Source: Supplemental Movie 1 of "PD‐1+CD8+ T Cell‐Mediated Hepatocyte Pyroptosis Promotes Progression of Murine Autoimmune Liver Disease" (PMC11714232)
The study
The authors use dnTGFβRII Aire−/− mice, which spontaneously develop severe autoimmune liver disease, and ask which liver CD8+ T cells matter in the disease and how they act on liver cells.

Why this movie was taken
PD-1+CD8+ T cells sorted from the livers of dnTGFβRII Aire−/− mice were put in culture with primary hepatocytes isolated by perfusion from wild-type mice (1 × 10^5 T cells to 1 × 10^4 hepatocytes per well of a 96-well plate, with anti-CD3 and anti-CD28 antibodies), and watched on a high-content imaging system at 37 °C, 5% CO2. One panel: a grey transmitted-light image with blue and orange fluorescence overlaid. The paper does not say what the blue and orange report in this movie; a dye for T cells and a dead-cell dye such as propidium iodide are possible but unconfirmed. Frame interval and total duration are not given, and no clock is printed. Scale bar 50 µm.

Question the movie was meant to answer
What happens to the appearance of hepatocytes over time when they are cultured with these T cells?

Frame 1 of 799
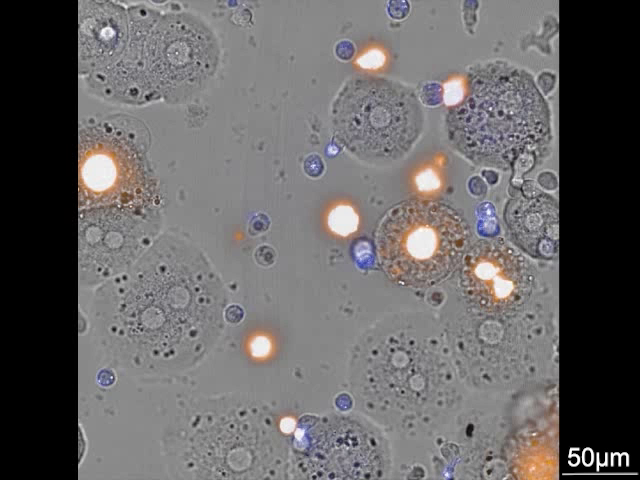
Two cell types share this well: primary mouse hepatocytes, and PD-1+CD8+ T cells sorted from autoimmune livers. The hepatocytes are the large, flattened cells with granular cytoplasm, dark inclusions that are probably lipid droplets, and one or two round nuclei, since binucleate hepatocytes are normal in liver. The small round cells carrying the weaker, cell-wide label are probably the T cells, but the marker is not exclusive: some small cells lack it, and the dense hepatocytes at the upper right and lower edge carry a faint diffuse version, either taken-up dye or autofluorescence. CD8+ T cells normally recognise peptide on MHC class I, then kill through perforin and granzymes, Fas ligand or cytokines. Here anti-CD3 and anti-CD28 stimulate them directly, so the culture tests what activated cells do to hepatocytes rather than which antigen they see.

The hepatocytes already differ in condition. Most are well spread with clear, unlabelled nuclei, which suggests intact membranes. At least three, including a binucleate one, have intensely labelled nuclei and diffusely labelled, coarse cytoplasm, and an out-of-focus labelled mass at the lower right may be another. If this signal is a membrane-impermeant DNA dye, which is unconfirmed, those cells are already dead, perhaps from isolation or from earlier T-cell attack. The small, strongly labelled bodies lying free are probably dead lymphocytes or released nuclei. Several T cells sit against hepatocytes, both labelled and unlabelled, but one frame cannot separate engagement from chance contact.

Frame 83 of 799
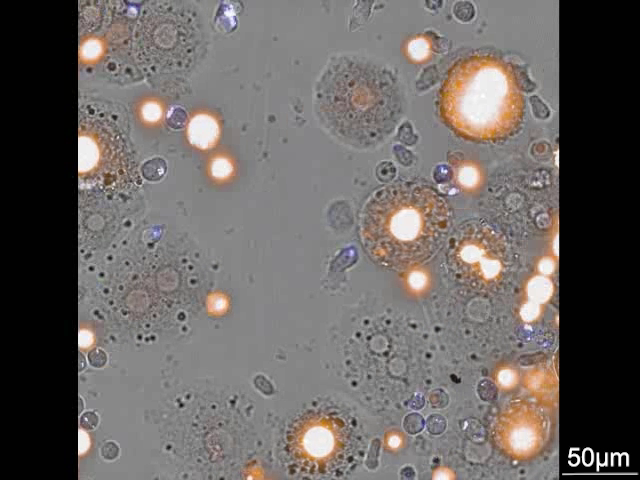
Two hepatocytes cross from intact to permeable in this interval, and both change shape first. The one at the lower edge, touched by small cells at the start, has rounded and coarsened by frame 9 and has an intensely labelled nucleus by frame 15. The large one at the upper right darkens and draws in by frame 39, raises a clear, organelle-poor skirt around a dense granular core by frame 45, and is filled with signal at frame 53, with a faint haze beside it that probably marks leaked contents. Each picture is held for about ten frames, so an abrupt switch means within one time step of unknown length. Swelling, then lytic membrane failure, fits primary lysis or secondary necrosis after apoptosis. Small cells sit at both borders, but no lethal hit is visible, and both hepatocytes looked denser than their neighbours from the start.

The lower-left hepatocyte shows the most suggestive contact: a labelled small cell crosses it by frame 15, its nucleus looks indented with a small cell at its rim at frames 23 to 29, and bright specks stay at that spot from frame 35, either local injury or a fragment left behind. The cell stays spread. Several others, including the upper-middle one and a binucleate one, slowly gain faint nuclear signal. Many small cells elongate, as crawling activated T cells do, while one beside the left binucleate hepatocyte blebs at frames 19 to 29 and then gains signal, as in apoptosis. Clear weaker label covers only about a third of its starting area by frame 83, so it does not mark every small cell.

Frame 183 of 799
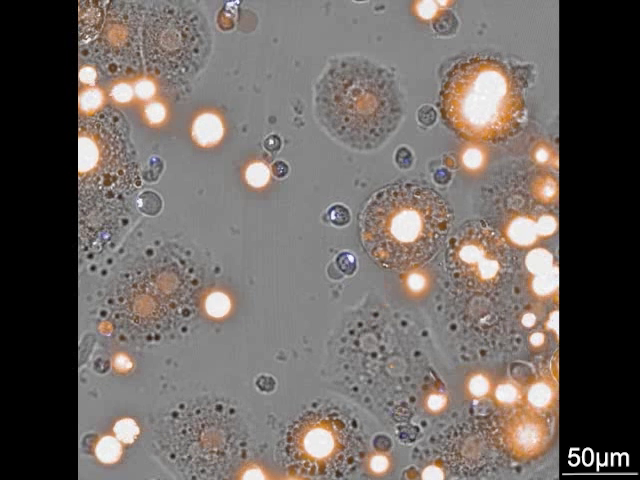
The surviving hepatocytes now deteriorate slowly rather than by sudden lysis: no clearly followed one makes the abrupt switch seen earlier. In the binucleate hepatocyte at left, the cytoplasm grows denser and coarser while the nuclear signal rises roughly fourfold, still far below that of a corpse. Small cells lie on or beside it between frames 100 and 133, but its nuclei were already faintly labelled. The upper-left and lower-left hepatocytes also gain nuclear signal, so the injury is probably widespread. Cytokines such as IFN-γ or TNF, Fas signalling, or culture stress could cause this; slow dye entry through intact membranes could also raise the signal.

One contact lasts. A weakly labelled small cell lies on the left-edge hepatocyte near its nuclei in most pictures from frame 103 to 183, though it may not be the same cell throughout. In the upper-middle hepatocyte a round, ring-bounded compartment appears beside the nucleus by about frame 169, a vacuole or perhaps an engulfed small cell.

The small cells are dying too. One beside the left binucleate hepatocyte becomes intense by frame 100, and another at the right brightens stepwise from frame 133 to 183. Several elongated cells round up, including two beside the rounded dead hepatocyte right of centre, suggesting lost polarity. If these are T cells, strong CD3 stimulation may be driving activation-induced death. Drifting bodies make counts unreliable.

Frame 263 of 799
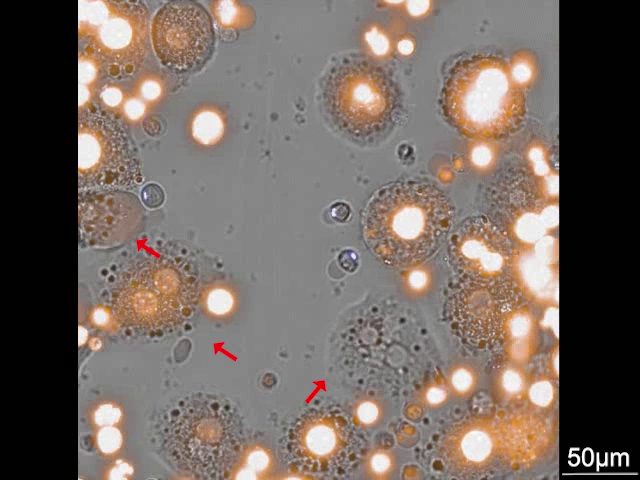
Hepatocytes are again crossing into lytic death, now by more than one visible route. The upper-left and lower-right cells, both with faint nuclear signal beforehand, have intense nuclei by frame 233. Faint signal can therefore precede membrane failure, though the left binucleate cell has not switched.

The upper-middle hepatocyte looks similar but is not yet permeable in the same way. The ring-bounded compartment beside its nucleus gains signal at about frame 195 and holds a compact, intense body from 205 on, while the neighbouring nucleus stays distinct and much weaker. This could be a dying small cell inside the hepatocyte, since autoreactive CD8+ T cells can enter hepatocytes and be degraded there (PMC7247839), or a fragment or second nucleus that fails first. A small cell meets its edge from frame 195, and one lies against or on it in nearly every later picture, but causation is unproven.

The left-edge hepatocyte marked by the authors changes differently. The small cell that lay on it is reduced to a refractile remnant by about frame 203; a smooth, organelle-poor balloon rises by 233, and the cell then draws up into a dome. This suggests water entry and detachment of membrane from cortex, as in oncosis or pyroptosis, but shape cannot identify the pathway. Another small round cell lies beside it throughout.

Two others, at upper left and right, retract by frame 263, probably losing adhesion. The marked lower-central binucleate cell stays spread with nearly unlabelled nuclei, so injury remains asynchronous.

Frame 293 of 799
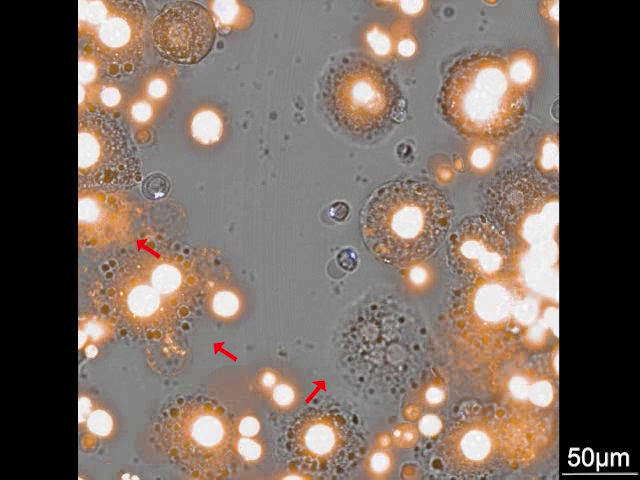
Membrane failure now takes four hepatocytes in quick succession, and each shows a pale bleb or balloon one or more pictures before the switch. In the left-edge hepatocyte the balloon seen earlier gains only faint signal, then nucleus and balloon fill together by frame 283, and the balloon has collapsed by 293. The right-hand hepatocyte raises a large, faintly labelled balloon by 273, fills by 283, and is diffuse residue by 293. The left binucleate hepatocyte probably shows a small unlabelled bleb at its lower margin at 263, though this could be a passing cell; at 273 a labelled balloon occupies that spot and both nuclei are intense, and by 283 the balloons are speckled ghosts. The lower-left hepatocyte has a pale balloon at 283 and switches at 293.

Swelling therefore precedes major permeability, followed by rupture or deflation. That fits oncosis or secondary necrosis after apoptosis. Pyroptosis remains possible, but in macrophages gasdermin pores make the membrane permeable as the cell swells (PMC5682879), so a balloon with only faint signal does not favour it. Faint nuclear signal before the switch supports sublethal injury.

The marked lower-central binucleate hepatocyte still excludes the signal but coarsens and begins to draw in its margin, probably losing adhesion. A small cell stays against the right-hand hepatocyte and another beside the left-edge one, but no new contact clearly triggers these deaths, so soluble or delayed killing fits as well as a direct hit.

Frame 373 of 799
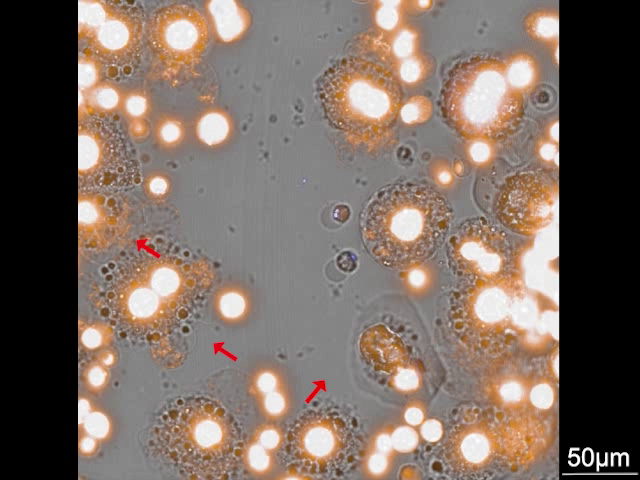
The last spread hepatocytes now detach and swell, while two others finish lysing at the same step. The rounded upper-left hepatocyte raises a balloon by frames 313 to 323, and by 333 its nucleus and the enlarged balloon are full of signal; by 346 the balloon is a speckled ghost, having probably leaked its soluble contents. The upper-middle hepatocyte, whose own nucleus had stayed weak beside the intense compact body, draws in and throws out many small blebs at 313, has large pale balloons by 323, and by 333 its nucleus is intense and the balloons are labelled and breaking up. A granular small cell pressed against it until 319 is labelled at 323 and intense at 333, so attacker and target may die together, or both may be failing from a shared cause.

In the marked lower-central binucleate cell the process is slower: its cytoplasm condenses and both nuclei gain faint signal by frame 346. By 373 it has collapsed into a dense core inside a broad, organelle-poor balloon, and the hepatocyte at the right edge has also rounded and ballooned. Neither shows the flood of signal typical of rupture, so adhesion and cortical support probably fail before the membrane does. A strongly labelled small body now touches the marked cell, but the cell was already contracting.

The small cell beside the left-edge hepatocyte outlives it, then becomes permeable and shrinks between 313 and 323. If it is a T cell, the effectors are dying alongside their targets.

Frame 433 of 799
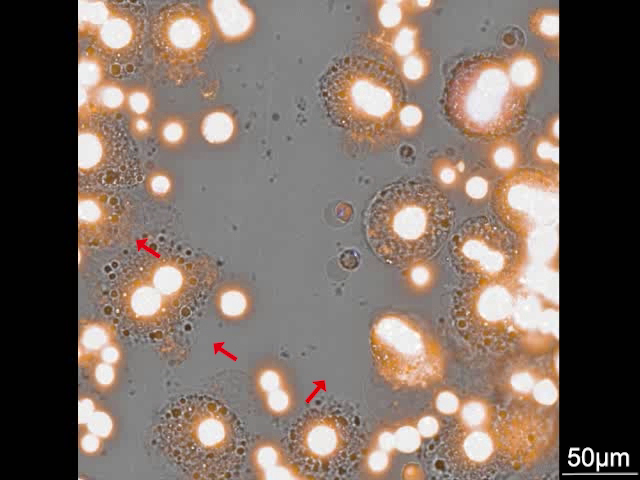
The last two hepatocytes that still kept the signal out now lose membrane integrity, so every clearly visible hepatocyte in the field is permeable. The right-edge cell fills by frame 383. The marked lower-central cell still excludes strong signal then, though it has raised another bleb; by 393 its nuclear region is intensely labelled and its balloon holds a diffuse haze. That haze is largely gone by 403, leaving a compact, granular remnant that barely changes afterward. This repeats the order of retraction, ballooning, then abrupt permeability, and the haze probably marks soluble contents escaping through a ruptured membrane. The small body touching the marked cell was already strongly labelled, so it was probably dead and not delivering a late hit.

Older corpses change little beyond fading of some balloon residue. Two small, blebbed cells in the central gap remain dim, so membrane failure is not universal among the small cells. Without a hepatocyte-only well, culture stress remains a possible contributor.

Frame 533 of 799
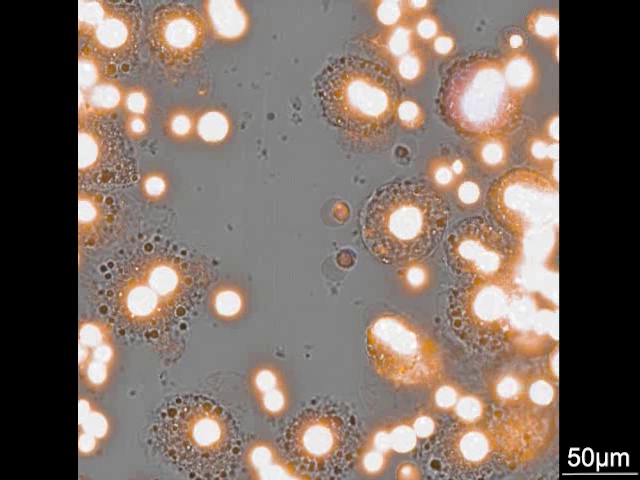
The hepatocytes have passed the active phase of death, and the remaining change is slow decay of corpses plus a late death among the small cells. Hepatocyte nuclei stay compact and strongly labelled, while the weaker cytoplasmic haze thins in the left binucleate cell, the left-edge cell and the balloon below the upper-middle cell. Soluble, dye-binding material such as RNA probably leaks out or degrades, whereas chromatin stays put. The dark droplets, probably lipid, also persist, so lysis has not dispersed the whole cell. The large upper-right corpse differs: its cytoplasm slowly gains more of the signal that marked the small cells at the start, by dye binding or rising autofluorescence.

Beside that corpse, a small ballooned cell gains faint signal from about frame 450, then switches to an intense, small core by 493. A condensed nucleus in a swollen envelope suggests apoptosis ending in secondary necrosis. The two small cells in the central gap lose much of the original cell label and gain weak death-associated signal without switching. If they are T cells, they are probably failing too, with no intact hepatocyte left in view to attack.

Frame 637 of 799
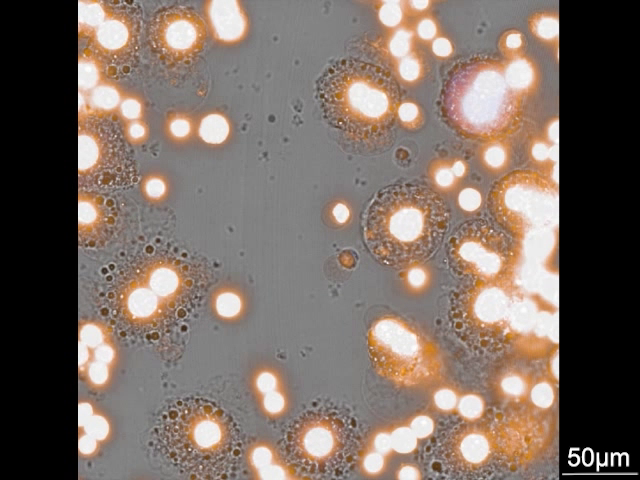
The small cells are now finishing the death that the hepatocytes completed earlier. In the central gap, the upper blebbed cell brightens slightly up to frame 585, then its compact core becomes intensely labelled by 602 and stays so. This supports the earlier reading that its weak signal marked a failing cell. The core lights up while the surrounding balloon stays almost clear, so the dye probably reaches condensed chromatin after the membrane gives way, as in secondary necrosis after apoptosis. A small cell at the lower edge, already partly labelled, brightens by steps until its core is intense by about frame 613, so not every cell switches abruptly.

The lower cell of the central pair gains only weak signal, with a trace spreading into its balloon from about frame 600, and has not switched, so even neighbours with similar shapes die asynchronously. If these are T cells, prolonged CD3/CD28 stimulation, lost survival signals or exhausted medium could explain their deaths.

The hepatocyte corpses barely change: their nuclei and dark droplets persist, showing that chromatin and probably lipid outlast membrane integrity.

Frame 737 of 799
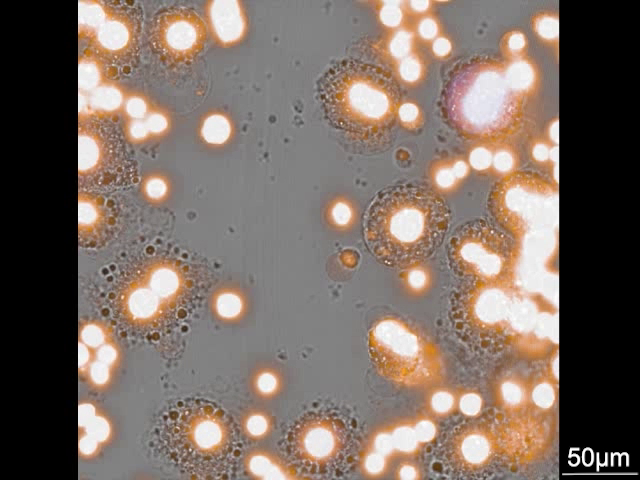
The culture has reached a near-static end state: every clearly visible hepatocyte is a permeable corpse, and the only clear change is a slow further rise of the weaker label in the large upper-right one. Their nuclei stay compact and strongly labelled, and the dark, probably lipid droplets hold their places, so chromatin and the stiff remains of the cytoplasm break down far more slowly than the membrane failed.

The lower cell of the central pair brightens slightly at its core but still has not switched, which fits slow dye entry into a failing cell. Beside the large upper-right corpse, the small dead cell's compact, irregular nucleus becomes rounder and about 40% larger in bright area, perhaps as its chromatin loosens and binds more dye, though saturation could exaggerate this.

Strongly labelled small bodies still shift: one pair at the lower edge separates between frames 687 and 704, and two others come together near the upper-right corpses. Being already permeable, they are probably drifting passively, so these new contacts are not T-cell engagement, nor the separation cell division.

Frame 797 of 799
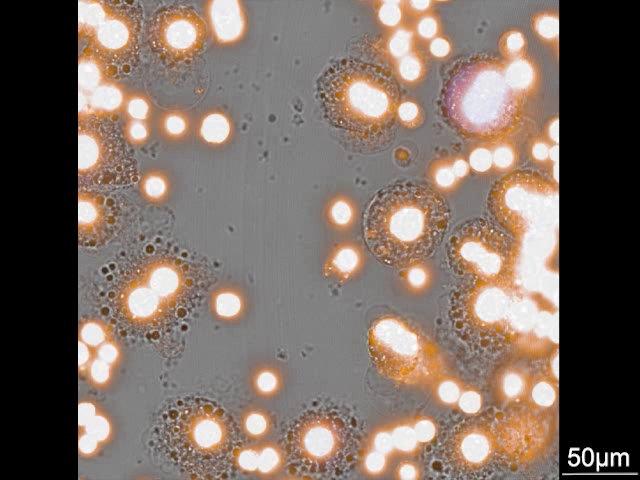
The lower cell of the central pair finally loses its membrane barrier, completing a slow decline with an abrupt failure. Its core is still only weakly labelled at frame 747 but intense by 751. Over the same step its smooth balloon fills with speckled signal and shrinks, leaving a small granular remnant by 767 that then persists. Dye probably floods the condensed chromatin as the swollen envelope ruptures and releases its soluble contents, again fitting secondary necrosis after apoptosis. With no intact hepatocyte nearby, late activation-induced death or exhausted medium is plausible if this is a T cell.

One dim body below the large upper-right hepatocyte corpse does not switch. It is a whole small cell that shrank earlier to a dark, compact core with a faint, clear balloon beside it, and its core signal keeps creeping upward to the end. It may therefore be a late apoptotic cell still slowing dye entry, which shows that membrane failure is not universal even now. A labelled small body beside the upper-left corpses moves away, returns and leaves again, consistent with passive drift.

The hepatocyte corpses are essentially unchanged. Many hepatocytes retracted or ballooned before becoming permeable, but without a control well this movie cannot assign that death to the T cells.

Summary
Primary hepatocytes share the well with small round cells, probably PD-1+CD8+ T cells, which anti-CD3/CD28 stimulates directly. Such cells can kill through perforin and granzymes, Fas ligand or cytokines, but no lethal hit is visible. At frame 1 most hepatocytes are spread with clear nuclei; at least three already have intensely labelled nuclei, probably dead if the signal is a membrane-impermeant DNA dye. Twelve more that can be followed then switch: two by frame 53, two at 233, four between 273 and 293, two at 333, and the last two at 383 and 393. Most coarsen and gain faint nuclear signal beforehand, and most retract or balloon. Corpses then lose soluble haze but keep their nuclei and dark droplets, probably lipid. The small cells die throughout; the central pair switches at frames 601 and 751, and one shrunken small cell never does. Each picture is held for about ten frames and the real interval is unknown, so "abrupt" means within one time step and absolute rates cannot be given.

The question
Hepatocytes lose their flat, spread form, coarsen and retract, and at least eight of the twelve raise clear or faintly labelled blebs or balloons before their nuclei abruptly fill with signal. The balloons then collapse or empty, leaving granular corpses. Frames 1, 263 and 373 show the course; frames 45–53, 273–293, 313–333 and 373–403 show ballooning before permeability most clearly. The movie answers the appearance question clearly, with the dye's identity the main gap. It only partly answers how they die: swelling and rupture fit lytic death such as oncosis, or secondary necrosis. Pyroptosis remains possible, although in macrophages gasdermin pores make the membrane permeable as the cell swells (PMC5682879). It does not show that T cells cause the death, because there is no hepatocyte-only well; small cells lie long against several hepatocytes, but no contact clearly triggers a switch.

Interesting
1. Several hepatocytes carry faint nuclear signal long before the abrupt switch (in the left binucleate cell it rises steadily from about frame 40 and switches at 273). Small pores or failing membrane repair could explain this; slow dye entry through intact membranes could too. Moderate confidence. Test with dyes of different sizes, gasdermin-deficient hepatocytes and perforin-deficient T cells.

2. The upper-middle hepatocyte holds a compact, intense body in a ring beside its nucleus from about frame 205, yet its own nucleus fills only at 333. The body may be an engulfed dying T cell, since autoreactive CD8+ T cells can enter hepatocytes and be degraded (PMC7247839), or a fragment or second nucleus. Low confidence. Test with three-dimensional imaging, a genetic T-cell reporter and a lysosomal dye, with and without wortmannin.

3. The small cells' weaker label is largely gone by frame 263, while it builds up slowly in the large upper-right corpse from about frame 270 to the end. That hepatocyte and the lower-edge one already carried it faintly at frame 1, and they were the first two to die. Dye uptake marking an injured cell, or autofluorescence, is plausible. Low confidence. Test with unlabelled T cells.

4. The last small cells form a compact core in a swollen envelope, then switch after the hepatocytes are dead. This could be activation-induced apoptosis with secondary necrosis, or exhausted medium. Moderate for the sequence, low for the cause. Test T cells alone with and without anti-CD3/CD28, a caspase-3 reporter, Fas ligand blockade and fresh medium.

